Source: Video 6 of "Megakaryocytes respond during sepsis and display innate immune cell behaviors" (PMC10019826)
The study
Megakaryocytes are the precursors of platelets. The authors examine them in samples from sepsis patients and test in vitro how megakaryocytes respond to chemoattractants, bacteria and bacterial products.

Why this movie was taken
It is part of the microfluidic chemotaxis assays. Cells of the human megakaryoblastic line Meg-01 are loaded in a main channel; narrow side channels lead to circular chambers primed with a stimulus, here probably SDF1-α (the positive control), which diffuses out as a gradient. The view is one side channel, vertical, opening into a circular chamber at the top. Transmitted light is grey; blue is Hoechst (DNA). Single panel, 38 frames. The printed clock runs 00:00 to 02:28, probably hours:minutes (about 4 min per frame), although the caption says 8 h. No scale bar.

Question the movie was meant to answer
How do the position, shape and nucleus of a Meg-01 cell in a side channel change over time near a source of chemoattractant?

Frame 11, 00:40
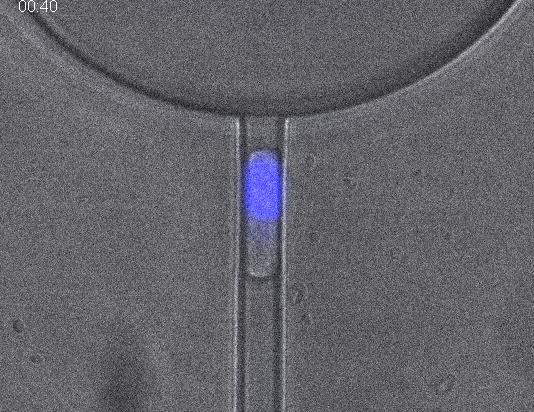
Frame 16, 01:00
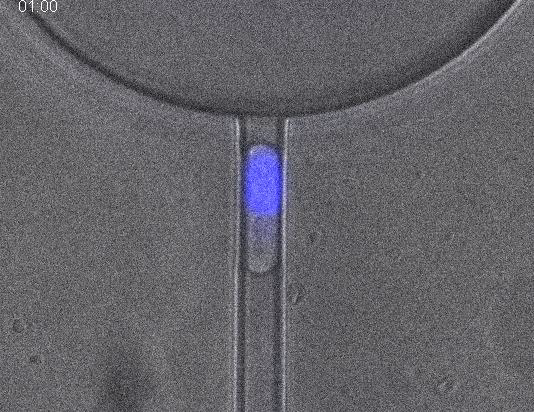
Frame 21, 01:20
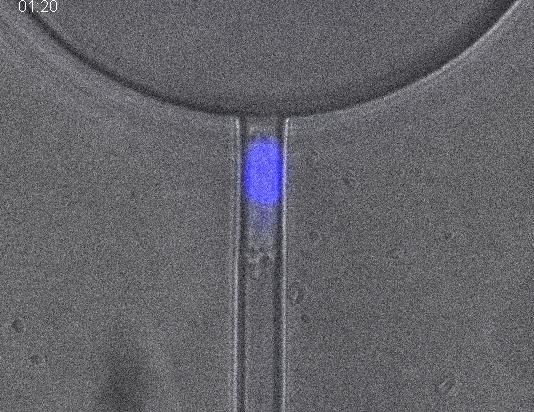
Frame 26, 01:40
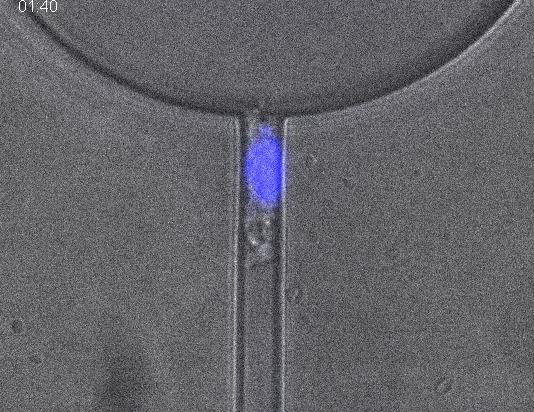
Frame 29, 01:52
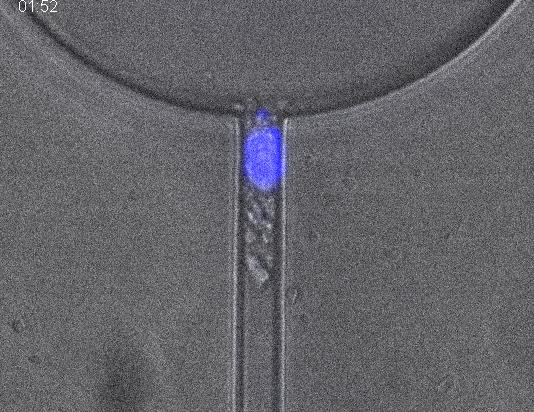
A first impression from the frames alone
Smooth creep gives way to surface breakup at both ends within one frame interval, before the cell reaches the mouth. Seen: at 01:16 both ends are smooth and rounded. At 01:20 the rear is lumpy and faint uneven material lies ahead of the nucleus, and by 01:24 a projection reaches the mouth. The nucleus fills the channel between the two ends, yet both change within the same 4-minute step, and no earlier slowing or rounding announces it. Inference: a cell-wide trigger such as a calcium rise, Rho/ROCK activation, caspase activation or membrane rupture fits better than a local response to the open chamber or to a steeper gradient at the front. Light damage from repeated Hoechst excitation could also cause a sudden late switch.

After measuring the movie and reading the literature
Both ends of a cell break up together
In the one cell filmed, a blood-platelet precursor creeping along a narrow channel lost its smooth outline at both ends between two consecutive frames, short of the opening, and over the next half hour or more fell into small round pieces; why it did so was not tested.

This rests on one cell, and no test of cause could be run: there is no marker of death, calcium or membrane integrity, and no faster imaging.

What is seen. A Meg-01 cell plugs a side channel, its nucleus filling the front half. For 19 frames it creeps forward at 0.9 px per frame with smooth ends, apart from a brief slanted rear at frame 5. Between frames 20 and 21 both ends lose their shape: the match to their own template falls from 0.82 to 0.34 in front and from 0.95 to 0.35 behind, while empty channel and outside areas do not change. No splice, lighting jump or drift explains it. The front was about 8 um short of the mouth. The observation is confirmed.

What qualifies it. One frame earlier the nucleus and front cap run about 2 px ahead of their track while the rear does not, so the front may lead. The front change is weaker at first, and both ends partly regain their template likeness in frames 22-24. The nucleus does not stop but advances in two jerks until about frame 30, against the caption.

What it may mean. In cells that cross other channels, ragged material ahead of the nucleus comes and goes between frames, and 2 of 11 also had lumpy or pinched rears. All 11 arrived intact. So roughness at the ends is not by itself breakup; the separate bodies and DNA-positive bud that follow are what set this cell apart. Apoptotic blebbing and disassembly fits best (about 0.6): in the one cell of Video_6.avi that the authors call apoptotic, blebs appear within about 1-3 ten-minute frames, and verified apoptosis in other leukocytes is staged and many-sited. A return of protrusion followed by death is the main rival (0.2). Light damage may be the cause and cannot be tested.

The reader's cell-wide trigger is plausible but unproven, since a change could spread 39 um within the interval. Contact with the mouth was not needed in this cell, and 11 of 11 others reached it intact; but one of three cells at the mouth in Video_5 broke up 4-5 frames after exit, so arrival may matter in some cells.

Caption Video 6 already reports the breakup before the chamber. Only the timing at two ends and the nuclear movement are additional, with an uncertain frame interval. A well-measured, ordinary case.

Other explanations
1. Return of ordinary protrusive activity at frames 20-22, with death or fragmentation only later (0.2). For: front-led forerunner and faster nucleus; in 11 of 11 followed crossing cells ragged material is seen ahead of the nucleus in some frames; partial recovery of the ends. Against: in 9 of those 11 the rear stayed smooth or simply tapered; here the rear fell apart at once and separated into bodies.
2. Regulated platelet-like budding, the authors' caption (0.1). For: round bodies. Against: debris at both ends, DNA in a bud, no platelet marker; the text itself says 'platelets or apoptotic bodies'.
3. Lytic rupture (0.08). Against: the diffuse blue tail is not lost at frame 21 (701; 541-633 before). For: it is lower in most later frames (391, 566, 489, 355 at frames 22-25, below 100 at the end), so leakage is not excluded; nuclear movement contaminates this measure.
4. Artefact (<0.02): excluded by checks.
Light damage is a possible cause under any reading and cannot be tested. For: repeated Hoechst excitation, high magnification; PMC11468280 does not exclude phototoxicity with high-power objectives. Against: many cells intact over up to 109 frames elsewhere, but at lower magnification; fragmented cells also accumulate there.

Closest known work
Nearest in event: PMC10019826, the source (opened). Left as new: only the timing at the two ends and the nuclear movement, in 1 cell.
Nearest in process: PMC4490561 (opened, passages): verified apoptosis of monocytes and T cells, with membrane blebbing, then many protrusions 'rapidly and simultaneously', then separate bodies; one transformation within 10 min. Differs: unconfined, other cell types, nuclei kept out of the bodies, whereas here a DNA-positive bud forms.
PMC8775998 (opened, passages): thrombin changes MEG-01 shape through PI3K/Akt and RhoA/ROCK. Same line; other stimulus, no confinement; no fragmentation in the passages read.
PMC10329040 (opened, passages): mouse megakaryocytes enucleate and fragment on repeated passage through the lung vasculature, with platelets also made in a microfluidic chamber. Differs: flow, primary cells.
PMC11468280 (opened, passages): Hoechst and phototoxicity; bears on light only.
PMC8087448 (abstract only): ROCK1 cleavage is needed for apoptotic contraction and blebbing. PMC4761988 (abstract only): megakaryocytes rupture under shear.

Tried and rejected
Splice, illumination, drift: none. Edge-gradient tracking after frame 21: meaningless, caps gone. Internal blue SD rises from 3.4-5.5 to 6-11 after frame 21, but the overlay is clipped and transmitted light mixes in; not read as condensation. Bleaching: clipped, uninformative. The large channel cell of Video_2.avi: no comparable switch in the frames viewed, but the crop cut the channel, so it is not counted. A fifth Video_1 cell (frame 98) was not followed to the mouth and is not counted. Channel speeds elsewhere are used only qualitatively: those cells cross in roughly 3-17 ten-minute frames, much faster than this one. The earlier wording that crossing cells keep a smooth rear, and that the bodies were of even size, is withdrawn: 2 of 11 rears were lumpy or pinched, and sizes were not measured.

